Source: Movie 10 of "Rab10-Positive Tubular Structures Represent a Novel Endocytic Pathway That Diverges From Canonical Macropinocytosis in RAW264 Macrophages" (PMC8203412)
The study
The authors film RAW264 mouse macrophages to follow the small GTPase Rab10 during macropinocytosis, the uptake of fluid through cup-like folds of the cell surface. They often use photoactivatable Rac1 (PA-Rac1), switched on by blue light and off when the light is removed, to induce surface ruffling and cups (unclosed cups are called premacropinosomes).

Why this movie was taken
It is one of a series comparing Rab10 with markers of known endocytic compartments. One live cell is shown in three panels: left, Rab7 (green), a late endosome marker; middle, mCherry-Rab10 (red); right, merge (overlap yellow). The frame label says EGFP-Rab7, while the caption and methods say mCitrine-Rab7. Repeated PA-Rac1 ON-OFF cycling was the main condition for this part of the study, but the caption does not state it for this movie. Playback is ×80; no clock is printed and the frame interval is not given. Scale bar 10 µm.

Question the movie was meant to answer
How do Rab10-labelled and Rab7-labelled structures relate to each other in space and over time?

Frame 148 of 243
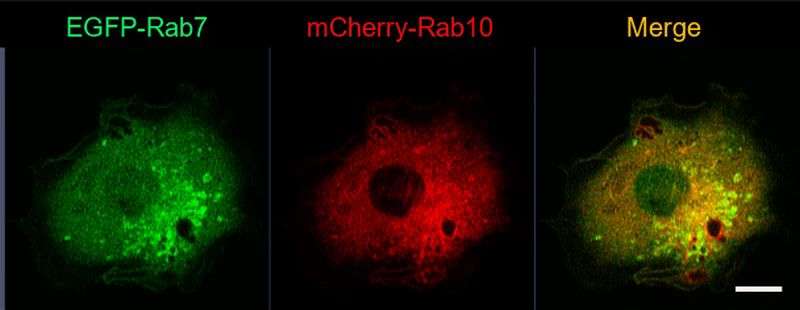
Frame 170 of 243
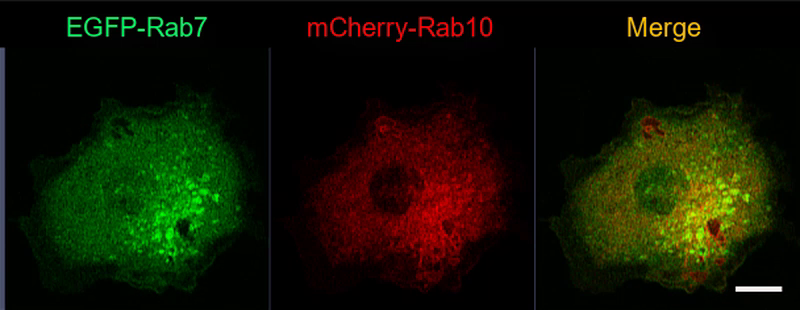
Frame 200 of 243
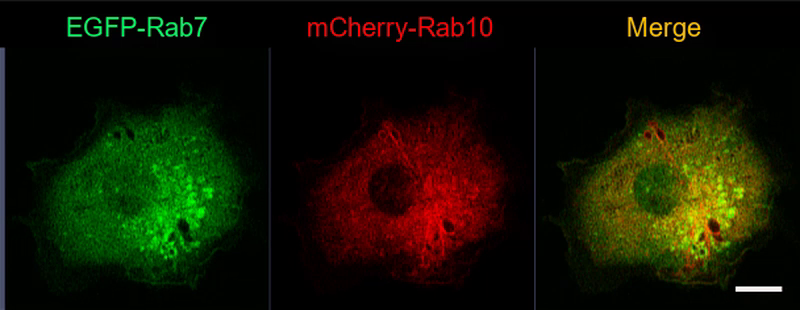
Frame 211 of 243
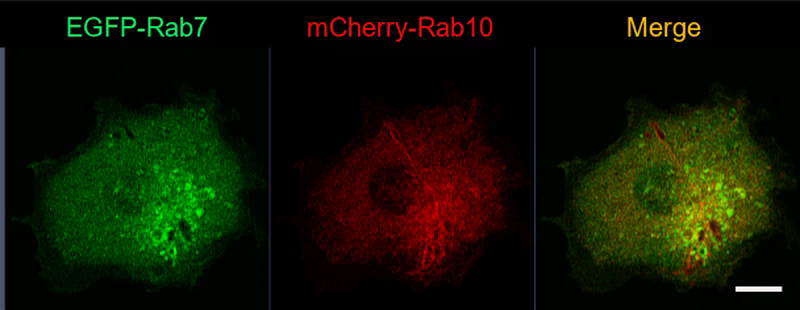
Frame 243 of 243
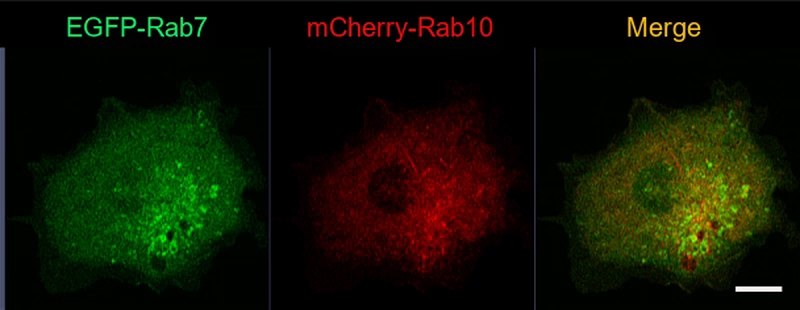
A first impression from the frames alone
A cup appears to be consumed into its tubule, which is then lost from the surface end inward, with no Rab7 stage. Seen: at 194-201 the cup has two or more Rab10-rimmed lobes. One lobe tapers into a straight line (208-215), its Rab7-excluding lumen closes by about 222, and the line then shortens from the surface side to an inner segment (229-243). No Rab7 outlines it. Established: conventional macropinosomes seal and mature through Rab5 to Rab7. Inference: the cup may be dismantled by pulling its membrane into a tubule, so it never becomes a sealed vacuole. The inner part keeps its contrast while the outer part vanishes, so uniform bleaching or defocus fits poorly.

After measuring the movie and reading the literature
Surface cup turns into an inward tubule
At one site in one mouse macrophage, a cup at the cell edge sends a thin tubule toward the nucleus and fades without gaining the late-endosome marker Rab7, and the tubule's outer part then disappears; the paper already reports the cup-to-tubule change and the missing marker, but not how the tubule ends.

Macrophages usually close surface cups into vacuoles that mature through Rab5 and Rab7. The first reader saw a Rab10-coated cup apparently drawn into a tubule, which then vanished from its outer end without a Rab7 stage.

What could not be tested comes first: membrane transfer, an open lumen, and fission versus Rab10 release all need markers or depth that this movie lacks. The one test of generality, outer-first loss in another movie, held for only 1 of 2 measured tubules.

The event itself is real, but it is one event in one cell, with about fourteen distinct time points because images are repeated. Two Rab10-rimmed lobes that exclude Rab7 sit at the margin. A tubule is absent at frame 187 and near full length by 195-198. Between 210 and 243 the outer part's contrast falls from 1.20 to 0.24, unevenly, while the inner part ends near 1.0; the line shortens from about 10.7 to 5.0 um. Green along the line stays near background. Steady Rab7 sharpness and normalised inner contrast exclude general defocus and bleaching, but not a slight tilt of this tubule.

Several measurements go against the reading. The lumen is not closed by 222; its hole is clear to 232. It fades with little loss of area, as a structure leaving the plane might. The tubule runs along one wall of one lobe. In the other lobe, Rab10 signal lies over the hole after 213. Both tubule ends shift inward at 240-242. So 'consumed into its tubule' remains an inference.

The paper already gives the core: Rab10-rich unclosed cups shrink and disappear by transforming into tubules lacking Rab5, Rab7 and LAMP1, with external membrane dye reaching both, and it proposes a change from fluid uptake to membrane flow. Cups with tubules appear in 4 of 4 untreated movies opened; under nocodazole cups persist with short tubules only.

The paper does not describe how the tubule ends, and says its fate could not be followed. Here the order varies: one Video 2 tubule kept its middle, another faded mainly from outside; Video 8 tubules broke up; one in Video 14 parted from its cup.

I judge this an ordinary example of the paper's own finding, with one undescribed detail that does not recur as a rule. Dense volumetric imaging with a membrane marker would separate fission, Rab10 release and tilt.

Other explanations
1) The outer tubule and cup tilt or drift out of plane: about 25%. For: single plane; holes fade in depth while keeping much of their area; red over the left hole after 213 could be a grazing view; both ends shift inward at 240-242. Against: Rab7 puncta sharpness steady (SD/mean 0.20-0.23, frames 202-243); green at the cup site relative to the cell did not fall (0.70 to 0.74) while red did (0.85 to 0.76). This excludes a global focus shift or local thinning, not a sub-micron tilt of one tubule.

2) Rab10 leaves the membrane while the membrane stays: about 25%, overlapping with the best explanation. For: right-lobe rim near background at 225 (1.04) while its hole lasts to 232. Against: the lag is one or two noisy time points.

3) Bleaching or display scaling: under 5%. Mean red fell from 36 to 28 between 201 and 241, but normalised inner contrast held near 1.0.

4) The cup seals and matures as a macropinosome: under 5%. No Rab7 rim appears, and the holes vanish where they are. Sealing itself was not tested.

5) Scan or compression artefact: under 2%. The line persists over 10 or more distinct images, is oblique and ends at the cup.

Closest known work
Nearest: PMC8203412 (opened, source paper). Same event, same marker result, same interpretation. Left as new: only the order of tubule loss in 1 event, which did not recur as a rule.

PMC8339009 (opened, selected passages): SopD, a GAP for Rab10, removes Rab10 from tubules in epithelial cells; its abstract links Rab10 removal to plasma-membrane scission at invasion sites. Relevant to Rab10 loss and scission; different cell type and setting.

PMC8325962 (opened, selected passages): JIP4 and Phafin2 promote retromer-containing tubules on macropinosomes after internalisation; not unclosed cups.

PMC8355319 and PMC8042924 (search abstracts only): macropinosome formation and PA-Rac1 ruffles by lattice light-sheet; no Rab10 tubule in those abstracts.

Rab8a tubules (Wall et al.) known only through the source paper's discussion.

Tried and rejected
Treating all 243 frames as independent: rejected, most are repeats. Global defocus: rejected on stable Rab7 puncta sharpness. Bleaching: rejected on normalised inner contrast. Outer-first loss as a rule: rejected, 1 of 2 measured tubules in Video 2 plus fragmentation by eye in Video 8. A clear lag between rim loss and hole filling: one or two noisy time points, not claimed. Run length at 198-217 not used, because lateral wander breaks the run. A cup-to-tubule fluorescence budget was not attempted: single plane and display-scaled data. The two earlier tubule sites in this movie were not measured.

